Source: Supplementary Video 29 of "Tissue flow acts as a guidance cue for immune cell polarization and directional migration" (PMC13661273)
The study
The authors study how embryonic myeloid (EM) cells, the first immune cells of the Xenopus laevis embryo, disperse as single cells. They culture explants of the anterior ventral blood island (aVBI), the tissue EM cells come from, on fibronectin-coated dishes and film them.

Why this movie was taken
It is an ex vivo grafting assay. An aVBI explant with labelled EM cells (magenta) was placed next to a host explant from the lateral region of another embryo (blue; apparently the membrane-RFP label given in the methods). Grey appears to be transmitted light. Left panel: control (CT) host. Right panel: host from an embryo injected with DD1, a dominant negative Dishevelled that disrupts Wnt signalling and is used to block convergent extension. In both panels the aVBI explant is at the top and the host below. Confocal; the printed clock runs from 00:00 to 11:00 (hours:minutes), about 5 min per frame. Scale bars 200 µm.

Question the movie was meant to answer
How do EM cells behave at and within a DD1-expressing host explant compared with a control host, in speed and persistence of movement?

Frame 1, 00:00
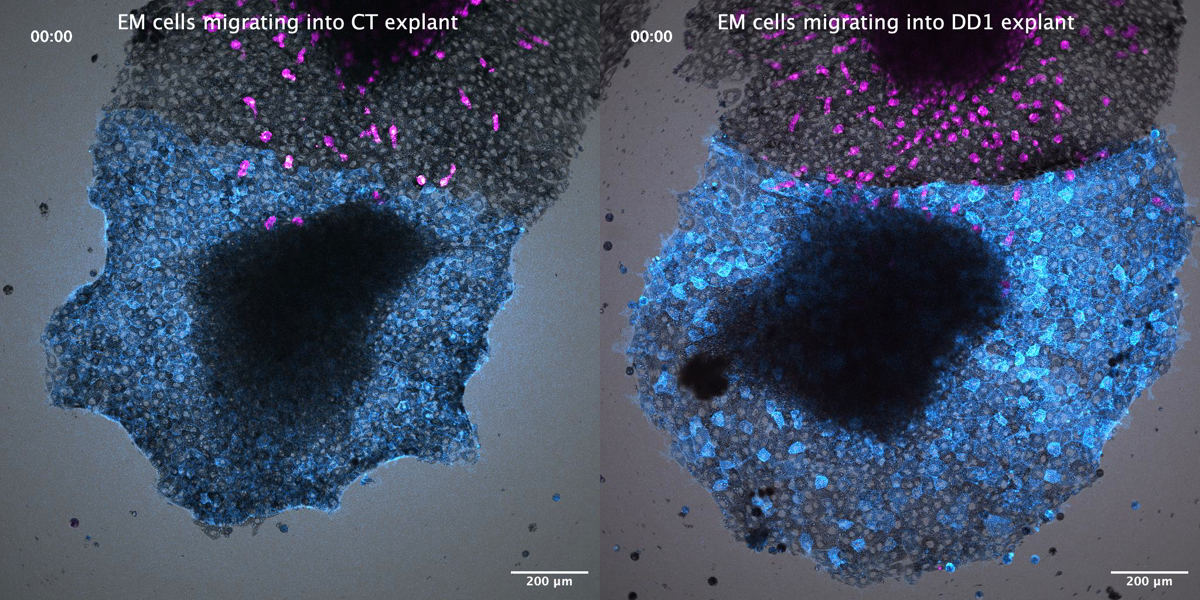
Embryonic myeloid (EM) cells are the Xenopus embryo's first immune cells. They arise in the anterior ventral blood island and leave it as single motile cells, spreading through other embryonic tissues before a circulation could carry them. Here they must crawl out of their own explant and into neighbouring lateral tissue, so the host's cell packing, adhesion, stiffness and signals could all shape their path. Dishevelled relays Wnt signals, including the planar polarity branch that drives cell intercalation in convergent extension. Because DD1 is in the host and not in the grafted EM cells, any change in their speed or persistence should reflect the tissue they meet.

Both pairs of explants have already spread into cohesive sheets on fibronectin and joined along a broad border; the opaque centres are probably thick, yolky tissue that has not flattened, and could hide EM cells. EM cells are already dispersed individually, some rounded and some elongated as expected of crawling cells. A few lie beyond the border in each host, so invasion has begun in both. The DD1 pairing starts with many more labelled EM cells, crowded between the aVBI core and the border, so raw counts of entering cells will not be a fair comparison. A still frame cannot yet show speed or persistence.

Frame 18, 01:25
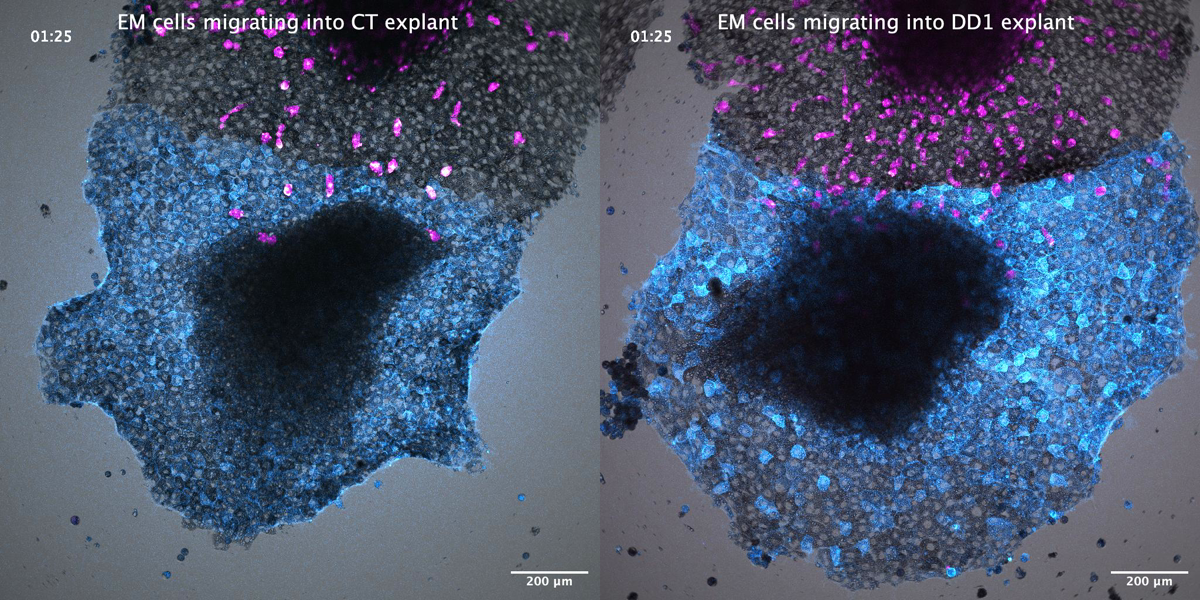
EM cells are now crossing the tissue border in both pairings, so DD1 tissue is not an absolute barrier. In the control, an EM cell already about 60 µm inside the host at the start keeps going along the edge of its thick centre, covering roughly 180 µm, about 2 µm/min. Others follow across the border, while the two earliest invaders end up touching at that same edge. Entry is not continuous: one EM cell waits rounded at the border for over an hour before stepping across, and its neighbour pushes a long process toward the host, then draws it back and rounds up. This looks like cells probing for gaps or grip between host cells, though the host junctions are not resolved.

Against the DD1 host, many EM cells still line the border and most invaders remain shallow, but a few lie beside the core, the deepest roughly 250 µm beyond the border since the start. The shallow ones may reflect poorer persistence, but crowding and the opaque core, which could hide deeper cells, are alternatives. Both host sheets barely change shape, so crawling, not tissue flow, probably carries the EM cells.

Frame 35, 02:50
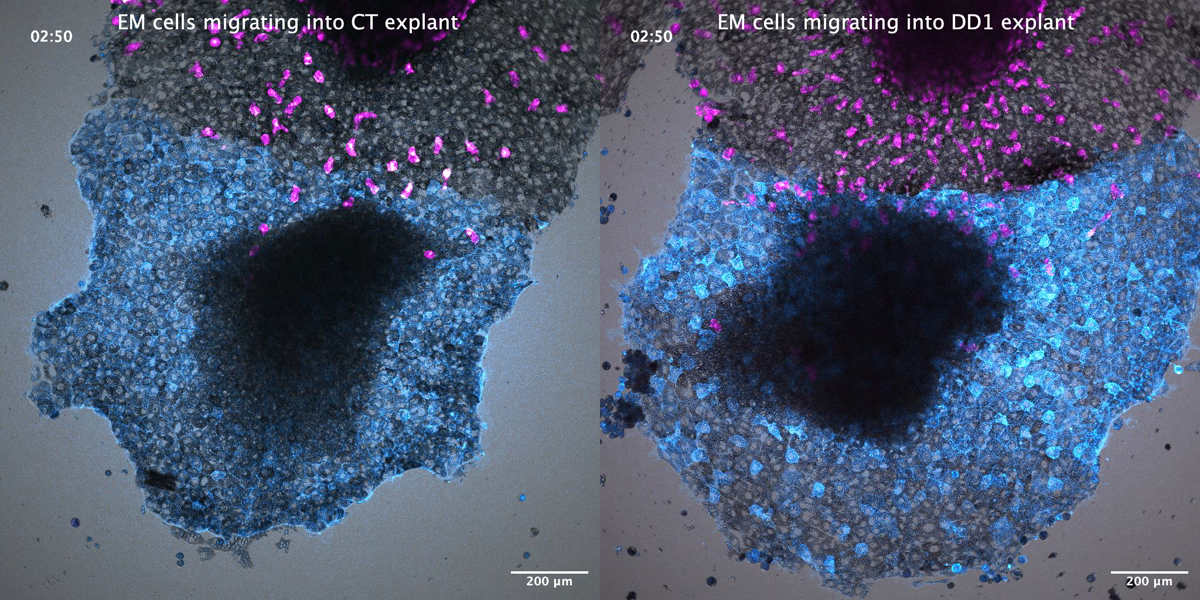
EM cells are now travelling deep into DD1 tissue, so this host still lets single cells pass. One appears at the flank of the thick core, well beyond the border, by about 02:10 and moves outward at roughly 3 µm/min, somewhat faster than the early control invader. Others show faintly within the core and along its opposite side, so thick tissue was hiding more of them. Whether they pass through, over or beneath it is unresolved, and many EM cells still crowd the border.

In the control, visible invasion gains little. Two EM cells stretch out and meet at the core's edge, then separate, one moving along the core and the other staying closer to the border; contact may redirect them, though local tissue could too. Another EM cell sits rounded at the border almost throughout, extending a thin process hostward only at the end, so entry still looks limited by finding a foothold. Invaders vanish near this core too, so visible depth alone cannot compare persistence.

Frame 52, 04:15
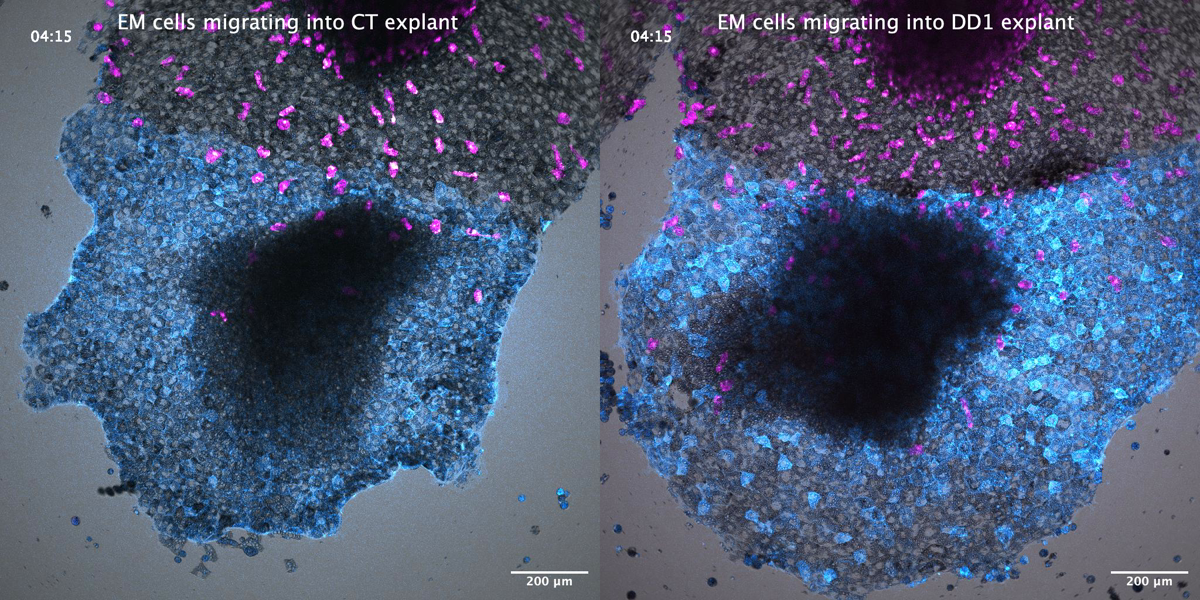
EM cells now spread through DD1 tissue on both sides of its thick core and just past its far end. Blocking convergent extension therefore does not stop their dispersal, though the larger supply of EM cells still confounds numbers. Their appearance around the core suggests some passed over, under or through it. One flank cell lingers for most of an hour, then moves outward at about 4 µm/min, so a slow spell here need not mean lasting confinement.

Control invaders are just as uneven. One travels roughly 190 µm through host tissue in 55 minutes, slows, then turns back toward the border. Another barely shifts but stretches sideways to about 80 µm, probably gripping at both ends without a dominant front. A border cell holds its process hostward for over an hour, then apparently turns sideways along the border, so reaching in does not guarantee entry. Other control cells do advance around the core. Neither host clearly imposes lower speed or persistence yet.

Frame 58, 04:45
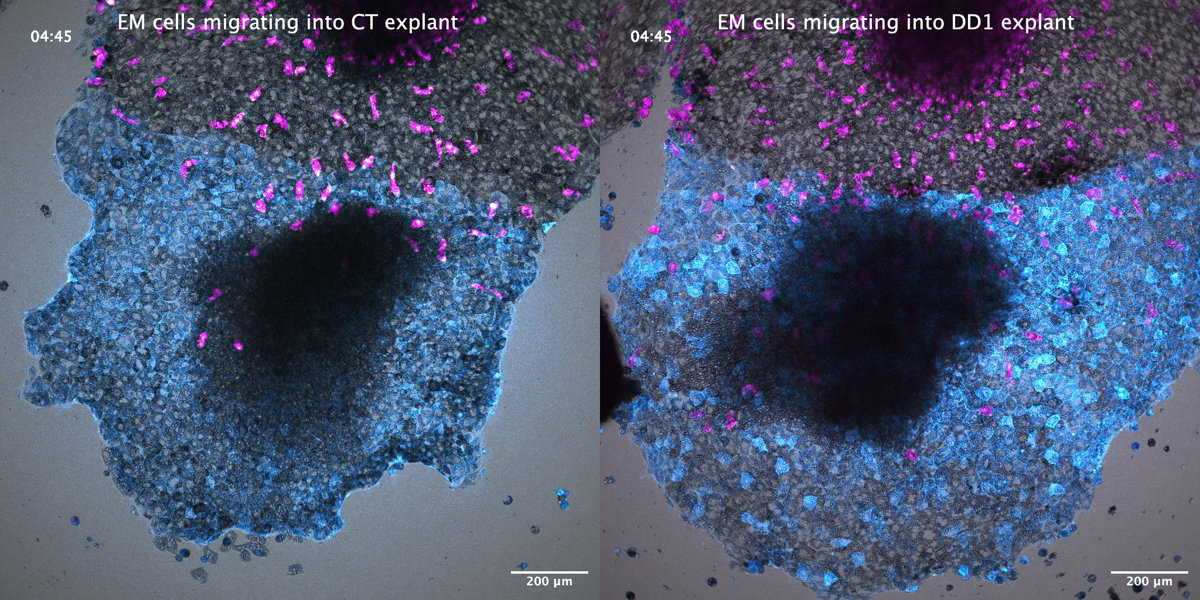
EM cells are converging on one spot in DD1 tissue. On the outer side of the core, an EM cell has sat compact since about 04:00; from 04:20 two more move in from different sides and touch or nearly touch it by 04:45. Dark, opaque material accumulates there at the same time, and the surrounding host cells become drawn into radial lines. This resembles immune cells gathering at dying or extruding host cells, but no marker reports death or engulfment, and settling debris could also supply the dark material. Elsewhere in that host, a hole in the sheet nearly seals, while another EM cell follows the outer margin inward at roughly 3–4 µm/min.

In the control, the cell that had turned back toward the border rounds up, then pulls into a dumbbell, two swellings joined by a thin strand, and holds that shape with little net travel. Another near the border stays stretched the same way, probably gripping at opposing ends. An EM cell that had been lying along the control border covers about 100 µm and steps into the host, so turning aside did not preclude entry. More EM cells emerge at the core's opposite flank.

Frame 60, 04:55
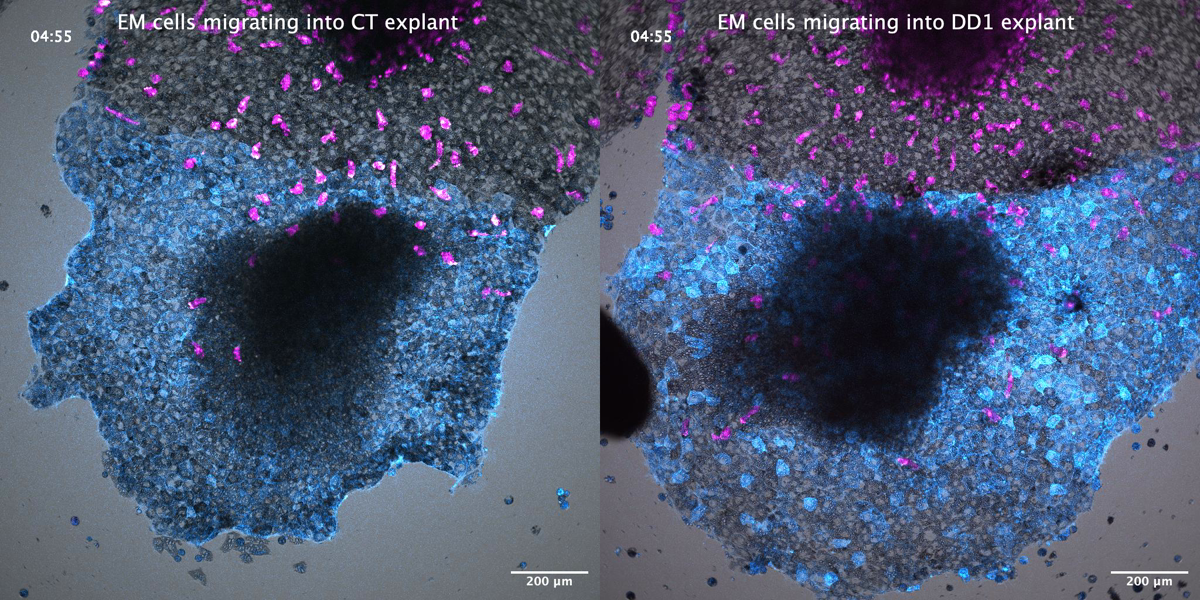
EM cells are mostly changing shape and grip over these ten minutes, with only short displacements in either host. In the control, the dumbbell still holds two swellings joined by a thin strand, and its neighbour nearer the border stays stretched. Another invader beside the core shortens from an elongated to a compact form while edging inward, as expected if its rear lets go and contracts forward.

DD1 tissue supports the same behaviours. Near the border, an EM cell stretches into a similar two-lobed form, so this shape is not peculiar to control host. Beyond the core, cells that were compact are now elongated, probably extending anew. Some in the group at its flank may have moved outward by about 50 µm, but a floating mass crossed over them midway, so identities and speeds there are uncertain. A difference in persistence still cannot be read from so short an interval.

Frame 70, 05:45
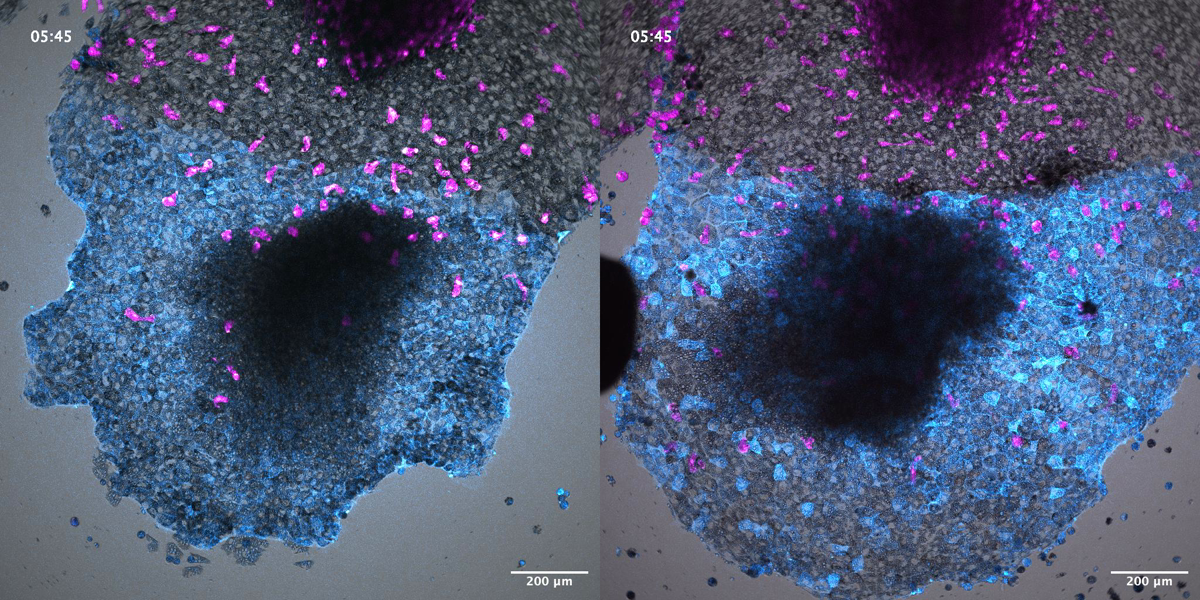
EM cells are resolving earlier stalls by letting go at one end, and contacts help shape which way they go. The control dumbbell draws its inner swelling toward the outer one by about 05:10, so it was probably one cell whose outer grip won. It then lingers near the sheet margin and stretches again. Its neighbour nearer the border is met at its outer tip by an EM cell newly arrived from the border, around 05:00. The newcomer sits on that tip, stretches farther outward, then parts from it; by 05:45 two compact bodies remain, most simply the newcomer and the shortened original cell. A third control invader idles beside the core, then moves 70–80 µm farther in during about 25 minutes. Speed again comes in bursts.

In DD1 tissue, more EM cells occupy the host beside the core, so entry continues. At the spot where EM cells converged, dark material forms a dense clump ringed by radially drawn host cells, and EM label still lies against it. Beyond the core, several formerly elongated cells are rounded and have moved only modestly, which could be poorer persistence or merely a pause like those in control.

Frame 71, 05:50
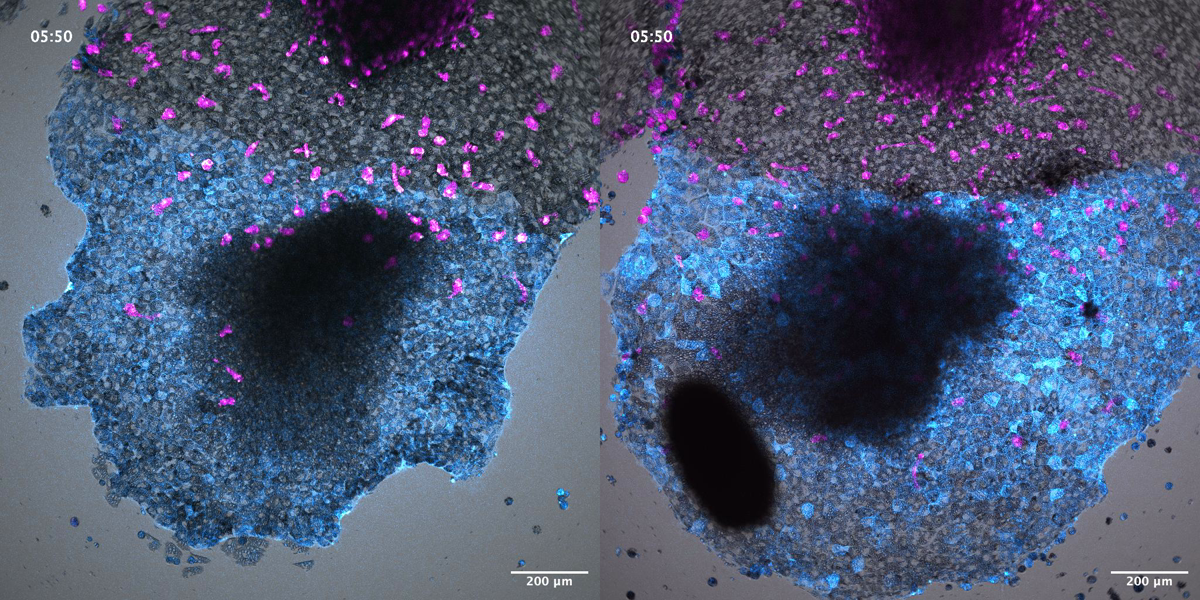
EM cells are mostly remodelling in place over these five minutes, and they do so in both hosts. In DD1 tissue beside the core, two stretched cells round up almost where they stood while a compact neighbour elongates. A cell can therefore switch form within five minutes, and the rounded cells I noted beyond the core need not be stalled. At the core's far end, one compact cell stretches along the core's edge, its centre shifting about 25 µm, and another farther out lengthens. DD1 host evidently still offers enough grip for protrusion.

In the control, a deep invader on the outer flank of the core changes from two lobes to one compact body trailing a thin tail, probably gathering at its better-anchored end before freeing its rear.

The floating mass now covers several DD1 invaders, so their disappearance is not retreat or death. This short interval shows no persistence difference.

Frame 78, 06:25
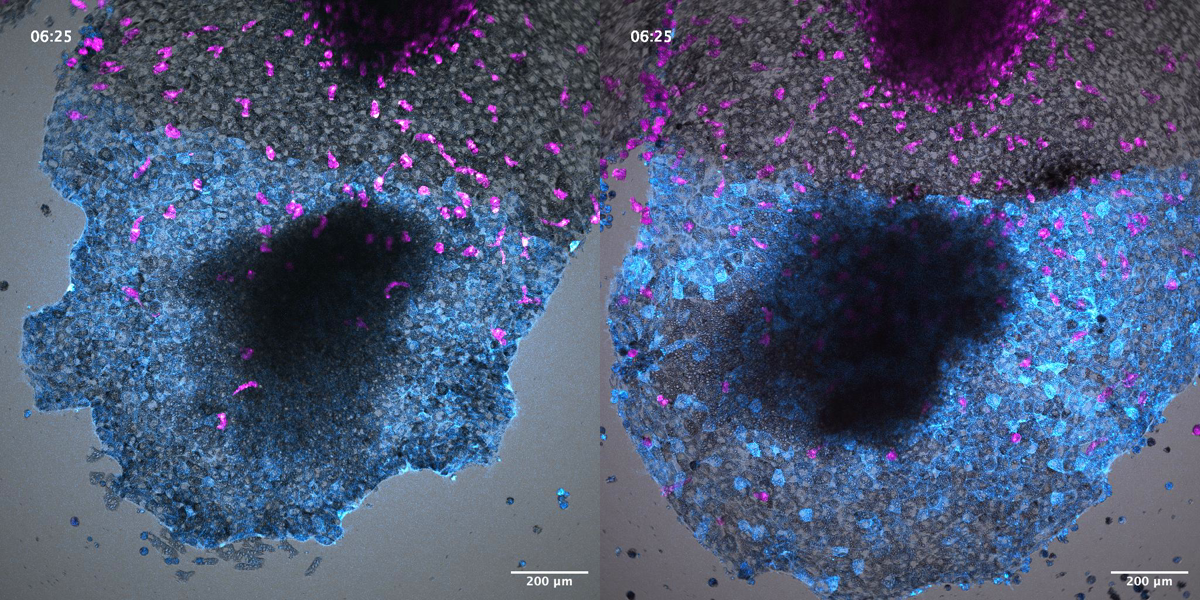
With the floating mass gone by 05:55, EM cells are revealed still present and crawling in the DD1 host it had covered, so they had not retreated. One then travels roughly 110 µm farther into host tissue in 30 minutes, close to 4 µm/min. Another creeps steadily along the flank of the core at about 2.5 µm/min, while a third stays almost where it was, changing only its outline. The dark clump where EM cells had converged shrinks to small remnants by 06:25, with EM cells still close by; clearance by them is possible, but the clump may simply have broken up or floated off. At the DD1 margin, another EM cell stays put beside dark bodies that begin to gather around it.

The control also mixes runs and pauses. One flank invader makes the longest clear run there, about 170 µm in 35 minutes, heading steadily toward the host margin; a nearby cell barely shifts, instead branching into several short processes, as if no front has yet won. At the control border, several EM cells lie stretched in a loose file, perhaps sharing a path between cells. Speeds overlap those in DD1 tissue.

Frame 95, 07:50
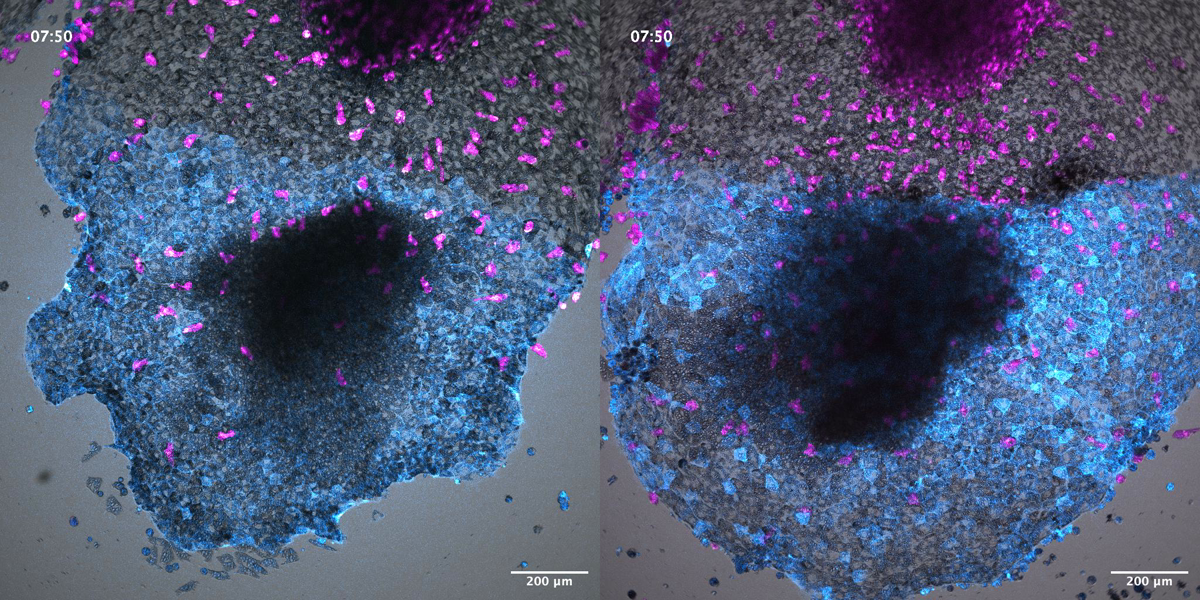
EM cells are now keeping one direction long enough to cross either host. In the control, the elongated cell at the core's flank travels roughly 330 µm in 85 minutes, nearly 4 µm/min, while cycling through curved, compact and branched shapes; front-rear polarity apparently outlasts those changes. In DD1 tissue, one EM cell completes a nearly straight run along the core's flank, begun about 05:40, of roughly 310 µm in 105 minutes, near 3 µm/min.

The earlier control runner slips over the free edge by about 06:45, then sits against its outer side for over an hour, so bare substrate apparently gives it little further guidance or grip. The branched cell nearby is joined by a second EM cell at about 06:55; they stay entangled, then reach the edge as two rounded bodies by 07:35, leaving faint labelled fragments behind. The loose file at the border breaks up.

At the DD1 margin, one EM cell stays amid the dark bodies until about 07:30 as neighbouring host cells are drawn toward them, perhaps because the sheet pulls on a local clump or wound. Compact EM cells pack densely before the DD1 border, where entry may be harder or the larger supply may simply outpace it.

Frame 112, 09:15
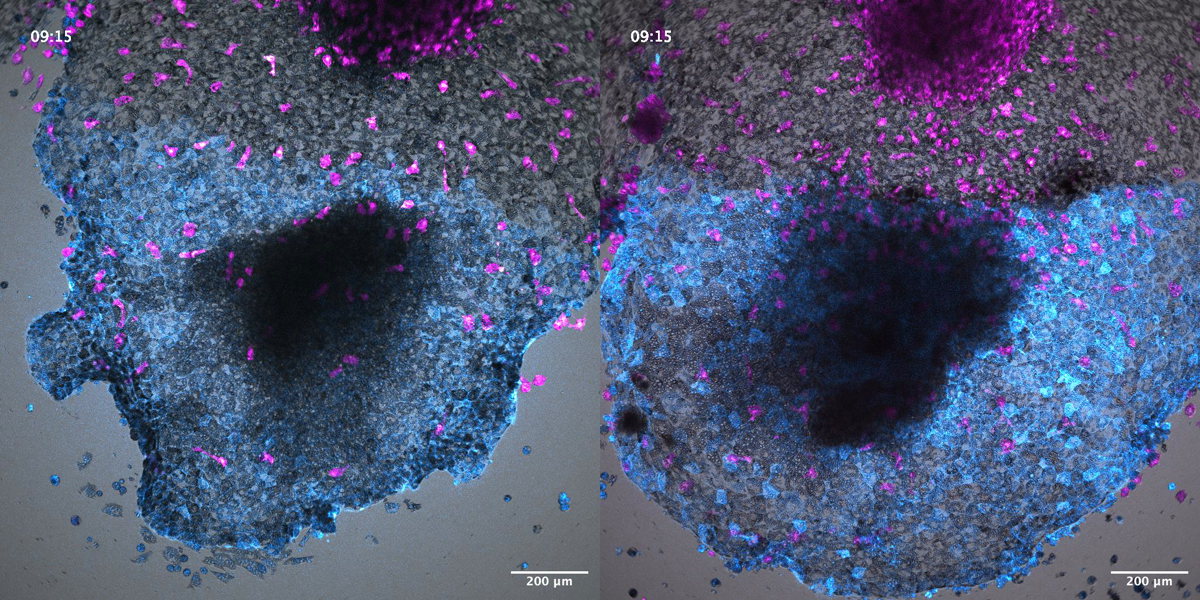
EM cells are collecting just outside the free edge of control host in two small groups. The runner already there stretches outward with a tail still tied to the sheet, and a second EM cell comes out through the margin beside it by about 08:20; by 08:45 both sit on bare substrate and by 09:15 they nearly touch. A short way along the edge, the two rounded bodies spread out again, so they were alive, and a third joins them by 08:45. All linger close by, so host tissue may be favoured, or bare fibronectin may offer poor traction; slight retraction of the sheet could have helped expose them. The host margin thickens and its side lobe shrinks, probably through contraction or weakening grip. Deep in the control, one EM cell apparently covers 250 µm in these 85 minutes, near 3 µm/min.

In the DD1 pairing, the crowd before the border thins as many more EM cells appear over the near side of the core and its flanks. The queue is apparently draining inward, which argues against lasting resistance to entry. Invaders also scatter farther toward the distal margin, but crowding still prevents a fair comparison of persistence.

